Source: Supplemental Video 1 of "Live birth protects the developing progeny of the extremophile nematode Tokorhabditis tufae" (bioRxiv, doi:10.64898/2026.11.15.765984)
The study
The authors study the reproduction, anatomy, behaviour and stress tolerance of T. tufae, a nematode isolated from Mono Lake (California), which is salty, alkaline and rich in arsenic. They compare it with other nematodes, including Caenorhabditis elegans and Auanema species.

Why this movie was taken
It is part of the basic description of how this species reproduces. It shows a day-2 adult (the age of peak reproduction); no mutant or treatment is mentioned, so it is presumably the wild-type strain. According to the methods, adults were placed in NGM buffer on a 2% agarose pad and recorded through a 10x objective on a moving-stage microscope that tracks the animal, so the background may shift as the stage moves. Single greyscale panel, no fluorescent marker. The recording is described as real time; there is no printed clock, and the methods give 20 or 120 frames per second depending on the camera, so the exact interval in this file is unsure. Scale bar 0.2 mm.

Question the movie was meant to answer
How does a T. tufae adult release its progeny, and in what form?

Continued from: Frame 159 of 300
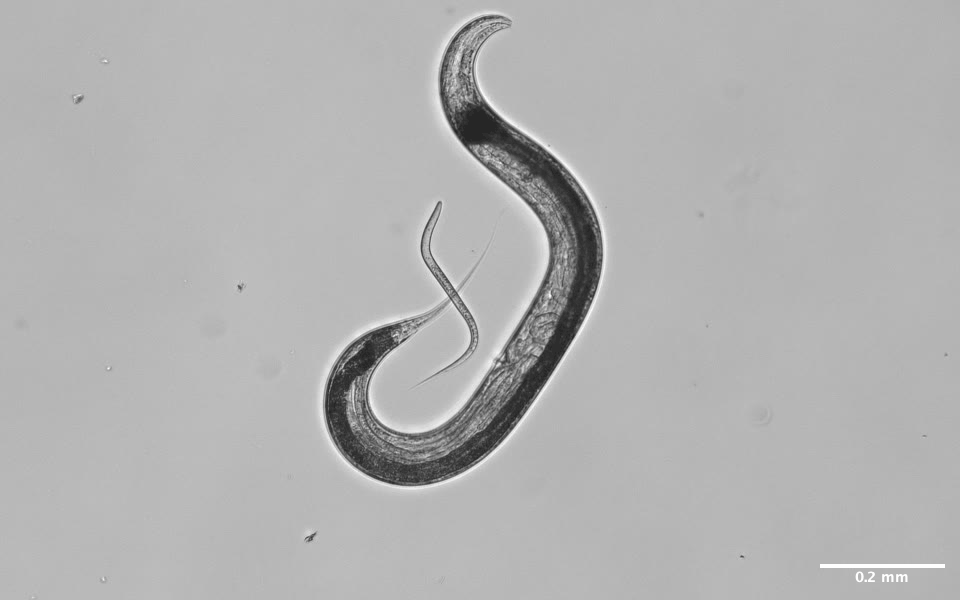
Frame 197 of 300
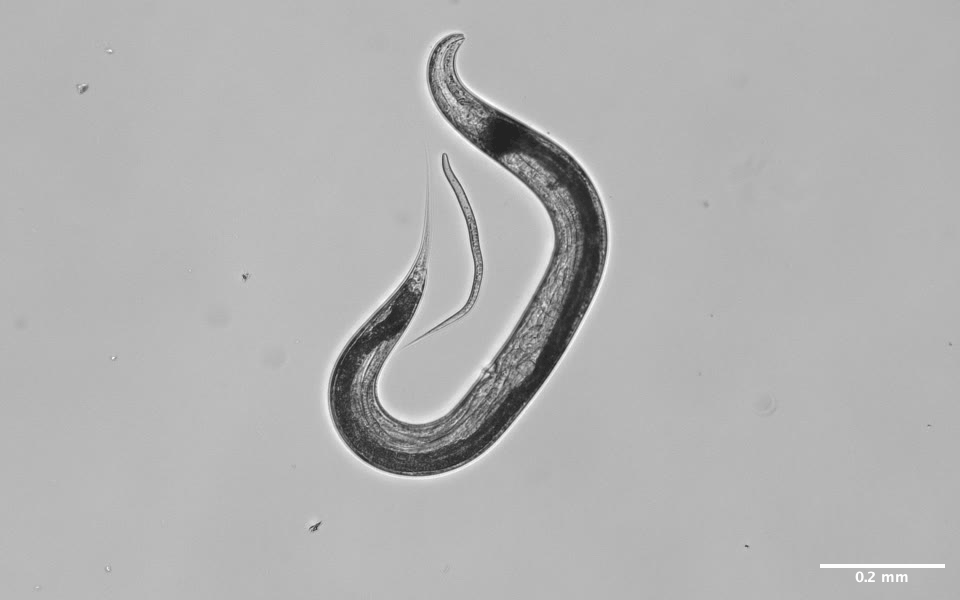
The newborn now makes headway by itself. Relative to the pad it moves about 0.06 mm headfirst, mostly in the first few frames, before slowing. Its front bend straightens early, so part of the head's advance is body extension, but the tail end shifts forward too. Its head then swings from side to side, which supports muscle-driven movement over elastic recoil. The mother's thin tail sweeps across it without dragging it along, although stirred fluid may help.

The mother keeps reversing, her vulva sliding about 0.03 mm rearward. Her hind end opens out of its ventral curl, with a slight dorsal bend at the tail base. Dorsal muscle there is probably starting the next reversal wave.

Inside her, the sibling coil ahead of the vulva remains, still with curved rings. A second, smaller ring, about 0.03 mm across, takes shape beside the gut just ahead of the vulva. It is probably a bend of another retained larva filling the space the newborn left, though overlap or focus could contribute. The vulva stays closed, so this rearrangement has not produced a second birth.

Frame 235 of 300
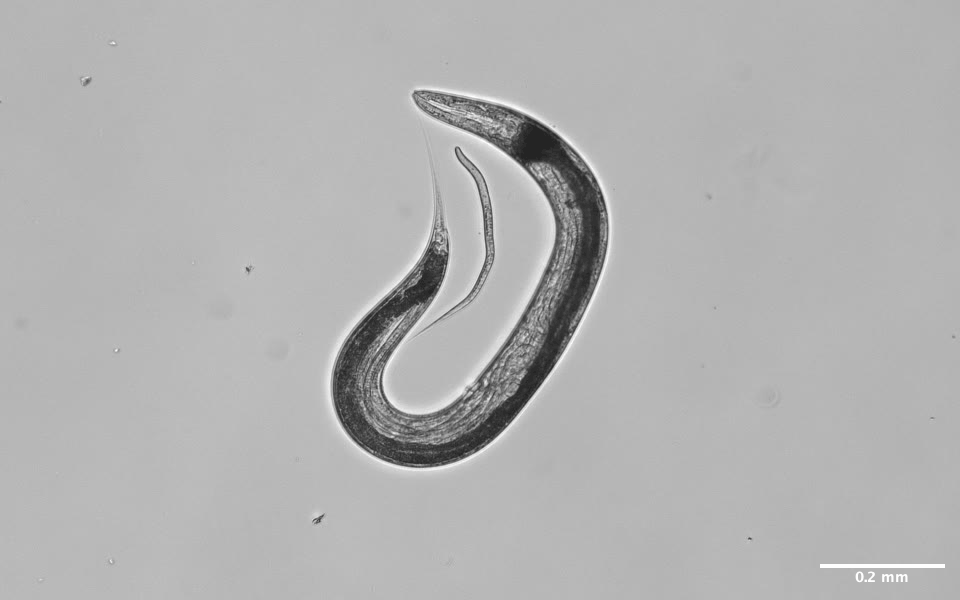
The mother keeps reversing without a second birth, while the newborn moves its body but makes no net headway. Against the pad, her vulva slides about 0.05-0.06 mm rearward into the next ventral bend. The dorsal hollow at her tail base deepens, so the next reversal wave is developing, probably through dorsal muscle shortening there. Late in the interval her head swings from its dorsal hook toward the ventral side, presumably as ventral head and neck muscles take over. The pale, slender pharynx now lies clearly ahead of the dense gut.

The larva bends its head end sharply to one side, and its tail tip kicks about 0.025 mm forward within a few frames. It then gradually straightens and the tail tip returns to where it began. Such a whole-body bend fits active muscle, but it is not steady crawling, perhaps because the larva grips the agarose poorly.

Near the vulva, the small ring beside the gut persists, while the coil ahead of it flattens and its rings blur into longer folds. Retained siblings are probably shifting, though the changing bend and focus could contribute. The lips stay closed.

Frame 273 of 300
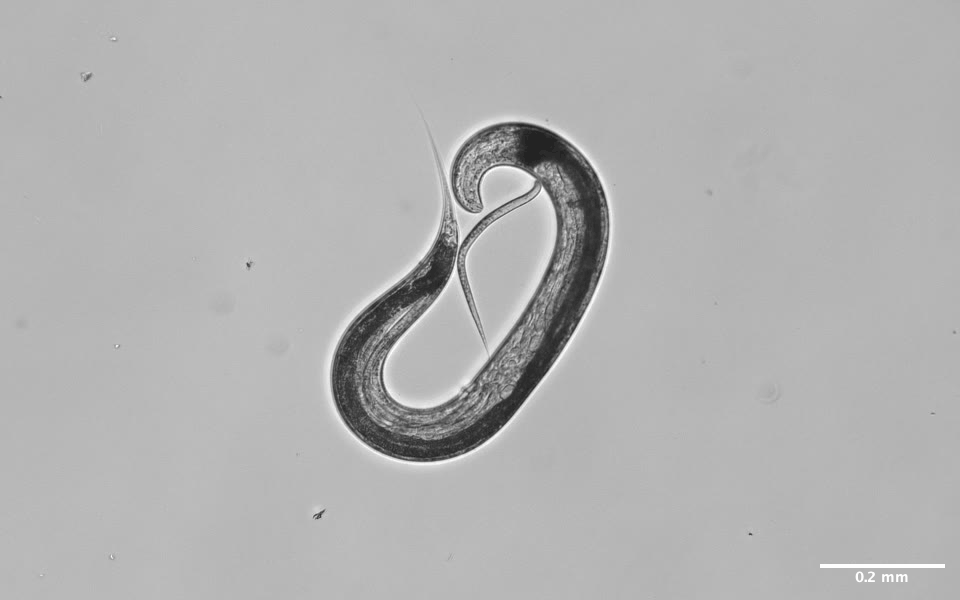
The mother nearly stops backing up and curls her head deeply toward her ventral side. Her vulva shifts only about 0.01 mm against the pad, while her head tip sweeps roughly 0.2 mm inward, slowing as the curl tightens. Ventral head and neck muscles are presumably shortening together. In *C. elegans*, long reversals often end in a deep ventral turn that reorients the animal, and this may be the start of one, though she has not yet changed direction.

The larva touches her neck, then becomes caught between her head and hind flank. After midway, both its ends swing quickly toward the same side while its middle stays against her tail base. Her head probably pushes its front, but a simple lever would send the tail the opposite way, so active bending or elastic release likely contributes.

Her vulva remains closed, with siblings still packed inside: this strong head bend expels none.

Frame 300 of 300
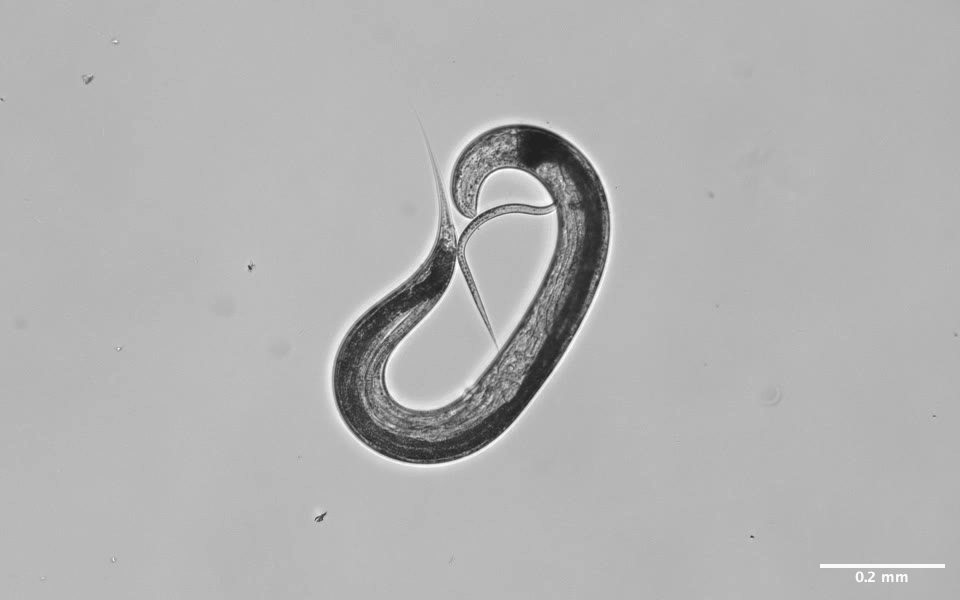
The mother has paused with her head still curled ventrally. Her vulva is almost stationary against the pad, so the reversal has stopped, but the turn I suggested has not been completed. Her head bend first eases, bringing the tip about 0.03 mm toward her tail base, then partly tightens again. Head and neck muscles therefore remain active while the rest of her body is nearly still.

The larva's front straightens against her neck. As her head tip reaches its middle, the larva abruptly arches off her tail base: its tail swings roughly 0.06 mm within about four frames, while its front slides rearward along her flank. It then settles back against the tail base with an S-shaped front. Her push could release stored bending, but the new curvature suggests that larval muscle contributes.

The vulva stays closed over still-packed siblings. The filmed birth therefore delivered one active, shell-free larva, without a second following within the recording.

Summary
The mother acts as a mobile brood chamber: her uterus holds folded, worm-shaped young along much of her body, beside a gut pushed dorsally, and one vulva controls their exit. She backs up by sliding through her own bends, probably through alternating dorsal and ventral muscle contraction, and this flexing alone expels nothing. From about frames 67 to 95 a coil just ahead of the vulva begins to unwind toward the exit. By frame 113 one larva lies in an S, from the vulval lips along the gut and around the coil, and it holds that position through frame 150. The lips bulge at frames 152-153, a tip shows at 154, and a larva nearly 0.4 mm long is free by 157. That is roughly 0.2 s if the file runs at 20 frames per second, which fits a clocked high-speed companion recording in which emergence also takes a few tenths of a second or less. The lips close at once over remaining siblings. The newborn bends by itself but makes little lasting headway. The mother's reversal nearly stops after about frame 235, and she ends with her head curled ventrally and her vulva closed.

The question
The movie answers the form of the progeny clearly for this birth: the mother releases a live, mobile larva through the vulva, head first, with no visible eggshell. How it is released is answered only partly here. The larva was lined up at the exit for at least 40 frames, which suggests that it takes an active part, but the burst itself cannot separate larval thrust from maternal squeezing, and no muscle contraction is seen directly. The study's other recordings tip the balance: a *T. tufae* birth shows no obvious vulval twitching, and a larva leaves a detergent-killed mother, though over a much longer time. Larval movement can therefore be enough, while a living mother may speed the exit. Hatching itself is not shown, and one birth cannot show that every offspring leaves as a larva.

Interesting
1. The newborn is roughly a quarter of its mother's body length, longer than a freshly hatched *C. elegans* larva (about 0.25 mm). Earlier work found that embryos of this genus grow inside the mother, which suggests that she feeds them (PMC8363662), and the study's supplement reports birth in the third larval stage. Both could explain the size. Staging and measuring uterine young, and tracing labelled maternal nutrients, would separate embryonic from larval growth.

2. One larva threads itself to the vulva, waits, and leaves in a burst, after which the vulva shuts on a full uterus. Birth may be triggered by a larva becoming active and finding the exit, with the passage acting as a passive gate; the vagina here is wrapped in stretched, elongated cells and has a sphincter at its junction with the uterus (PMC8363662). Confidence is moderate, from one event plus the killed-mother recording. Comparing births from mothers with paralysed muscle but active larvae, and the reverse, would test it; calcium imaging of vulval and uterine muscle would show whether a living mother also pushes.

3. The mother stays active around young that seem to move inside her, whereas internally hatched larvae consume a *C. elegans* mother and leave through her body wall (PMC8363662). Her uterus, described as a long, thick-walled tube in this species (PMC8363662), may resist damage, or the larvae may stay quiet until shortly before birth. Here the folds beside the vulva change more than those elsewhere during the approach to birth, which fits mainly one or a few larvae being active, though focus contributes. Electron microscopy of the uterine wall and survival of mothers prevented from giving birth would help.

